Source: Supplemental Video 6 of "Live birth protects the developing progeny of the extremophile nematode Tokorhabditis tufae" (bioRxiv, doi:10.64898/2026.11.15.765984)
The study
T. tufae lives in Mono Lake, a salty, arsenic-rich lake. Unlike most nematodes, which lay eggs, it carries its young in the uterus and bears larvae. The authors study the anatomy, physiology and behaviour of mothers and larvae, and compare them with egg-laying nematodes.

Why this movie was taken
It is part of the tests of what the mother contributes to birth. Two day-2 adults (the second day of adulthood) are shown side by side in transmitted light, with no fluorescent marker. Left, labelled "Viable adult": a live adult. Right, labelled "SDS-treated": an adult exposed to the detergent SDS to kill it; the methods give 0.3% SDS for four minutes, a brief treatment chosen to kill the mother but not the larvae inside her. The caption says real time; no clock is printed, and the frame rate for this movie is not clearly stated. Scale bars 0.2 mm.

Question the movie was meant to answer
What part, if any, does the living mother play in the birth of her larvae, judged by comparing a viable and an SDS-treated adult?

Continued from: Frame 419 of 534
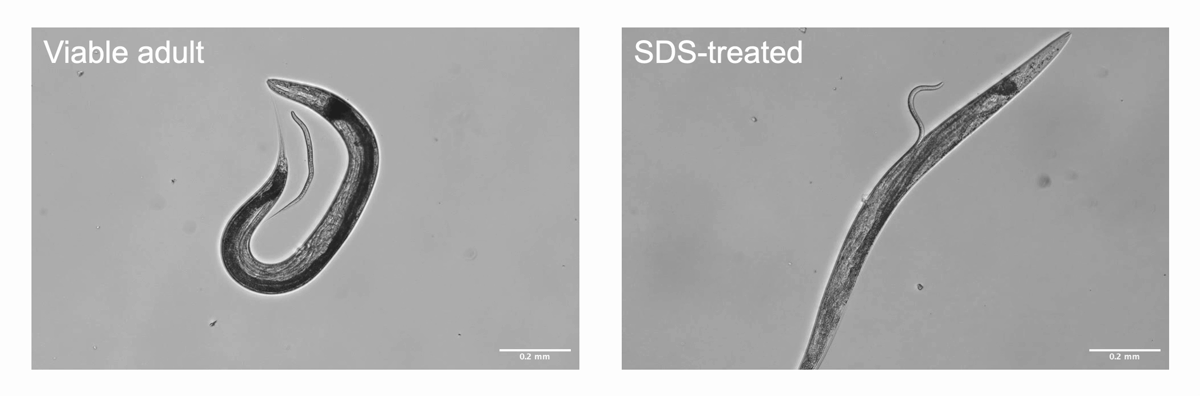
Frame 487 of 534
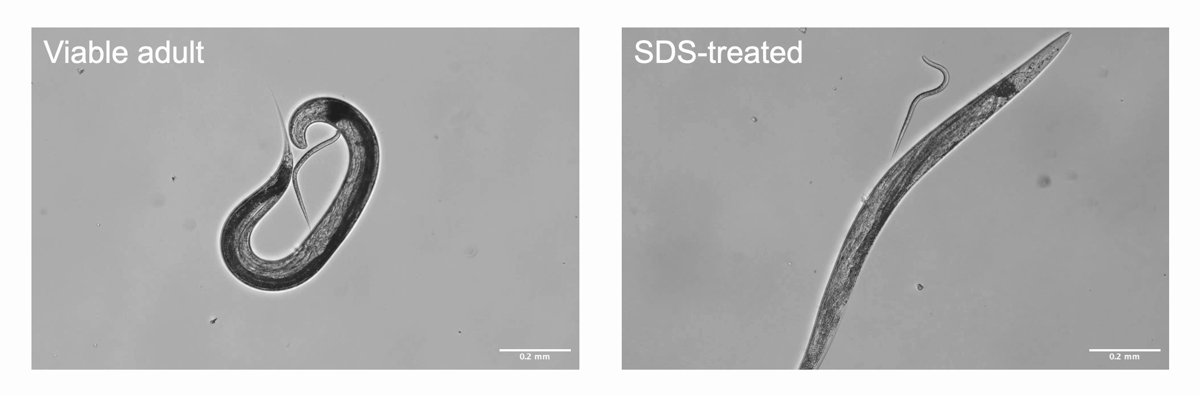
The viable mother nearly stops backing and curls her head sharply inward. Her head tip swings about 0.2 mm, while her vulva and pharynx-intestine junction slip only about 0.01 to 0.02 mm. The vulva lies on the inside of the curl, so ventral neck and head muscle is probably shortening. In *C. elegans*, a deep ventral head bend after a reversal often begins a turn, and this may be one. No second larva leaves her closed slit, so this strong bend far from midbody does not trigger expulsion.

Her newborn is pinned between her head and tail base, then its front half swings quickly across to her neck. Its tip hooks and unhooks, suggesting active bending, but the mother's contact probably moves much of the rest.

The larva of the SDS-treated mother lifts its tail away from her as its front bend changes shape. It is now clearly separate and moving beside a still-motionless body, which confirms that its birth is complete.

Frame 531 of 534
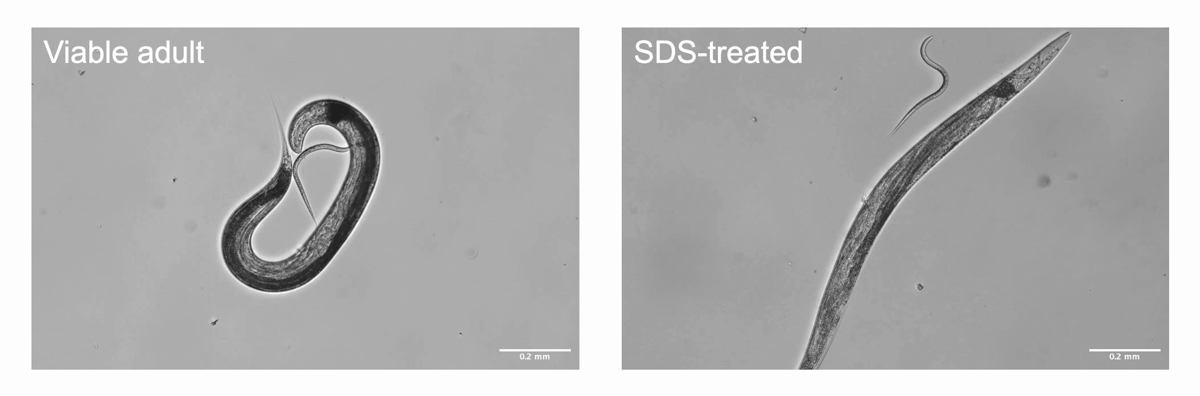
The viable mother has almost stopped travelling. Her vulva and pharynx-intestine junction stay nearly fixed while her head curl opens slightly, bringing the tip against her tail base, so the turn I suggested has not developed. With her body this still, her newborn's movements are more clearly its own: its front half straightens, then arches quickly against her neck, and the arch moves away from her neck as its tail shifts back and forth by roughly 0.05 mm. Its body-wall muscle is probably working, but her head and tail base still hem it in, so it gains little ground. No second larva leaves her vulva.

The larva of the SDS-treated mother crawls about 0.05 mm onward while its main bend stays in place and its tail leaves her side, a normal-looking wave that makes lasting SDS paralysis unlikely. She remains motionless. In this pair, larval effort can complete birth without visible help from the mother. Birth was much faster from the living mother, but what she adds, if anything, is not visible here, and one birth each cannot establish how general the difference is.

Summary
The mother broods motile larvae in her uterus, and they leave through the vulva. The viable mother passed body-wall muscle waves that drove her backward from the start for most of the movie. Her vulva went through a strong bend (frames 95–161) without releasing a larva. A rounded larval or embryonic outline lay against the vulva from about frame 197. At frames 271–277 one larva came out head first: a blunt tip, a straight front, a sharp bend, then free. No gaping or twitching of the slit was seen beforehand. The newborn bent on its own at once (279–283), while other brood stayed behind the closed slit. The mother later curled and almost stopped (487–531).

The SDS-treated mother never visibly moved, but her young did throughout. A blunt peg, probably a larval end, stuck out of her vulva from frame 1. It swung headward (95–133), tailward (133–191) and headward again, lengthening slowly to about 0.07 mm by frame 277. The larva then bent its way out faster, its folded hind body unwinding inside her (about 283–340), slipped its tail free at about frame 375 and crawled off. Each mother released one larva. The frame rate is not clearly stated, so durations remain in frames.

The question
Partly answered. In this pair, a mother with no visible movement did not prevent birth: the larva flexed at the exit, emerged and crawled away beside her still body. The living mother's birth was far faster, about six frames against more than 370. What she contributes is not shown. Pressure from her muscles, relaxation of the vaginal sphincter described in this species (PMC8363662), or simply a more vigorous larva would all fit. In the study's companion recordings, vulval twitching precedes *C. elegans* egg laying but not live birth in this species, which argues against a *C. elegans*-like maternal push.

Several limits remain. There is one birth per mother. Immobility suggests death but does not prove that her uterine and vulval muscles had failed. Emergence had probably begun before frame 1, so its start and trigger were missed and may even have preceded the treatment. SDS may also have slowed the larva or stiffened the opening.

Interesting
1. Strong bending at the vulva released nothing, and birth came during backing, with the vulva in a straighter segment. In *C. elegans*, forward movement increases before and during egg laying (PMC10081309), and eggs are released after the vulva-side body-wall muscle relaxes (PMC5142809). Birth here may share the bend phase but not the direction. Confidence is low with one event. Score many births against bend phase and direction, in live and muscle-blocked mothers.

2. The larva in the SDS-treated mother flexed at the vulva for over 240 frames with little gain, then went from about 0.07 to 0.25 mm exposed within about 70 frames. The opening may be the main resistance, overcome once enough body is outside to push or wriggle, and a living mother might lower it by relaxing the sphincter. Confidence is high for the timing, low for the cause. Compare emergence in mothers with relaxed or contracted muscle, using uniformly healthy larvae.

3. Both larvae left head first, as did those in two companion recordings of live mothers. Head-first exit could let a larva push against the uterus with its trailing body. Confidence is high for these births and low for the function. Compare immobilised larvae in living mothers, and score the orientation of larvae before birth.

